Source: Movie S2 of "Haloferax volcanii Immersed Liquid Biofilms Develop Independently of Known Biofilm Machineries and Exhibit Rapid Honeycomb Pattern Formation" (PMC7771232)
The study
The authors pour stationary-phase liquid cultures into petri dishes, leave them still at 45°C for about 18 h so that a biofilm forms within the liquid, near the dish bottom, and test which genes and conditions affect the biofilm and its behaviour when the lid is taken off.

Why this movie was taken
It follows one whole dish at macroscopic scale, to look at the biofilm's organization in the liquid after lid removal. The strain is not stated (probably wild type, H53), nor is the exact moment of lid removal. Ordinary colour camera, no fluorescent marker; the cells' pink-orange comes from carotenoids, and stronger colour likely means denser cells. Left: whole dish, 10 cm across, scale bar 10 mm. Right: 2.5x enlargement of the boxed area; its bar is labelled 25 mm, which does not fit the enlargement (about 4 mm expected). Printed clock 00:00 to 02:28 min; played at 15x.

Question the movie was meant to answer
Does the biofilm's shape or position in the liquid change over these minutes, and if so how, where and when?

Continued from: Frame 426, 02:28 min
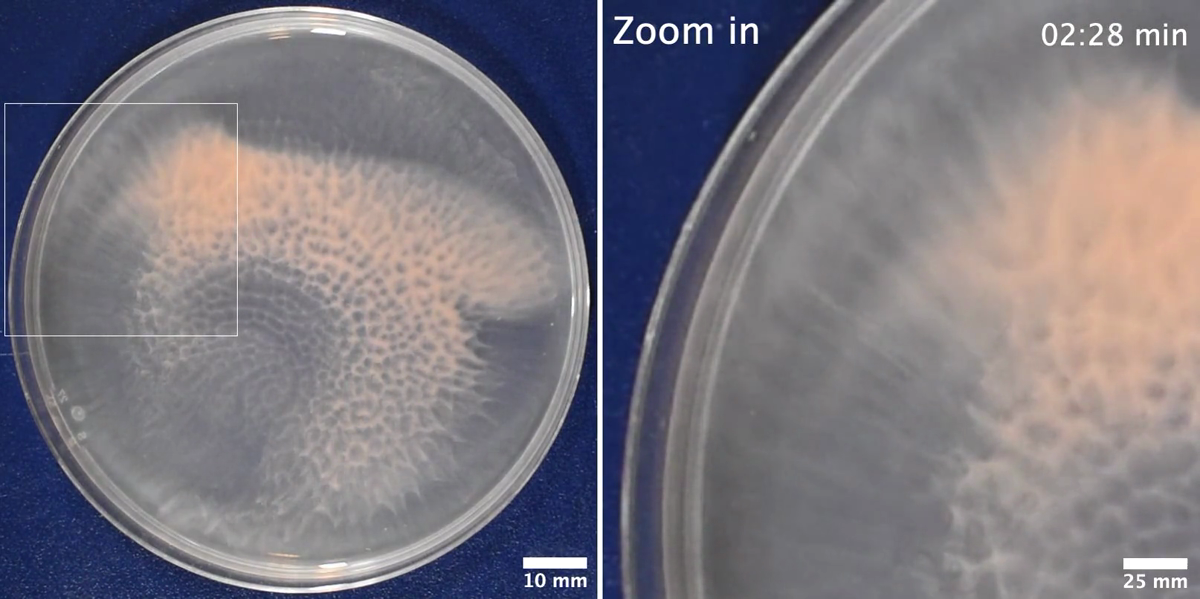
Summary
*Haloferax volcanii* cells left standing form a loose layer within the liquid, probably held together by weak contacts and secreted polymers, so moving liquid can reshape it. For about 20 seconds the community kept its pigmented bank, paler sheet and swirls, but parts crept at about 0.03 mm per second and fine streaks faded. From about 00:24, cells were displaced from small gaps, first in thin regions, then in the bank (00:33–00:36) and much of the sheet (00:39). By 00:50 they were packed into honeycomb walls around compartments 1–3 mm wide. The walls then loosened, clearly by 01:11 in the boxed region and in much of the sheet by 01:30. Wisps of cells left the bank's outer edge from about 01:00 and travelled to within about a millimetre of the wall by 02:08, while the edge behind them drew back. From about 01:35 a second network of rounder compartments replaced the first in the inner sheet and along the arcs, and lasted to 02:28; cells nearer the rim formed streaks. Speeds of 0.03–0.1 mm per second far exceed swimming, 2–4 µm per second in other work (PMC6509185). Evaporation-driven convection probably gathered the cells, and outward flow probably frayed the walls; neither flow was seen directly.

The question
The movie answers partly. It clearly shows the biofilm's shape changing: no honeycomb at 00:00 or 00:14, honeycombed at 00:50, loosened at 01:30, and re-patterned inward but streaked toward the rim at 02:08 and 02:28. Patterning began in thin regions and spread through the bank and sheet; dispersal was earliest and strongest rimward in the boxed region. Sideways position of the bank and sheet changed little, while detached wisps moved about 5 mm to the rim. Vertical position is unresolved because the view is from above. Lid removal is not timed here, but a companion movie of another dish, started 2 s after lid removal, also shows gaps from about 25 s and strongest walls near 40 s. The timing is therefore similar in two dishes, and this movie probably also starts within seconds of lid removal. The cause stays open, as neither movie shows a covered dish.

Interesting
1. The existing cell distribution seems to guide the first honeycomb: gaps opened first in thin material and lined up along old arcs. Cell density may set local timing, or flow may simply start there. The order is fairly sure, the cause not. Test: layers of controlled density, with tracer beads to map flow.

2. The first walls were not simply kept: rows of gaps along the arcs were erased and rounder compartments opened in new places. Cohesion alone could not open new gaps, so continuing flow is more likely; this is fairly sure for the layout, a guess for the cause. Test: replace the lid after the walls form, and compare living cells, killed cells, matrix- or adhesion-deficient mutants and passive particles. Non-swimming mutants would check that motility is unnecessary.

3. The outer edge shed wisps that ran to the wall while the remaining edge retreated. Outward flow at one depth with return flow at another would explain both, and could disperse cells to new places. The opposite movements are fairly sure; their depths and any dispersal are guesses. Test: image from the side with labelled cells, count cells near the rim, and follow whether they rejoin the biofilm after covering.

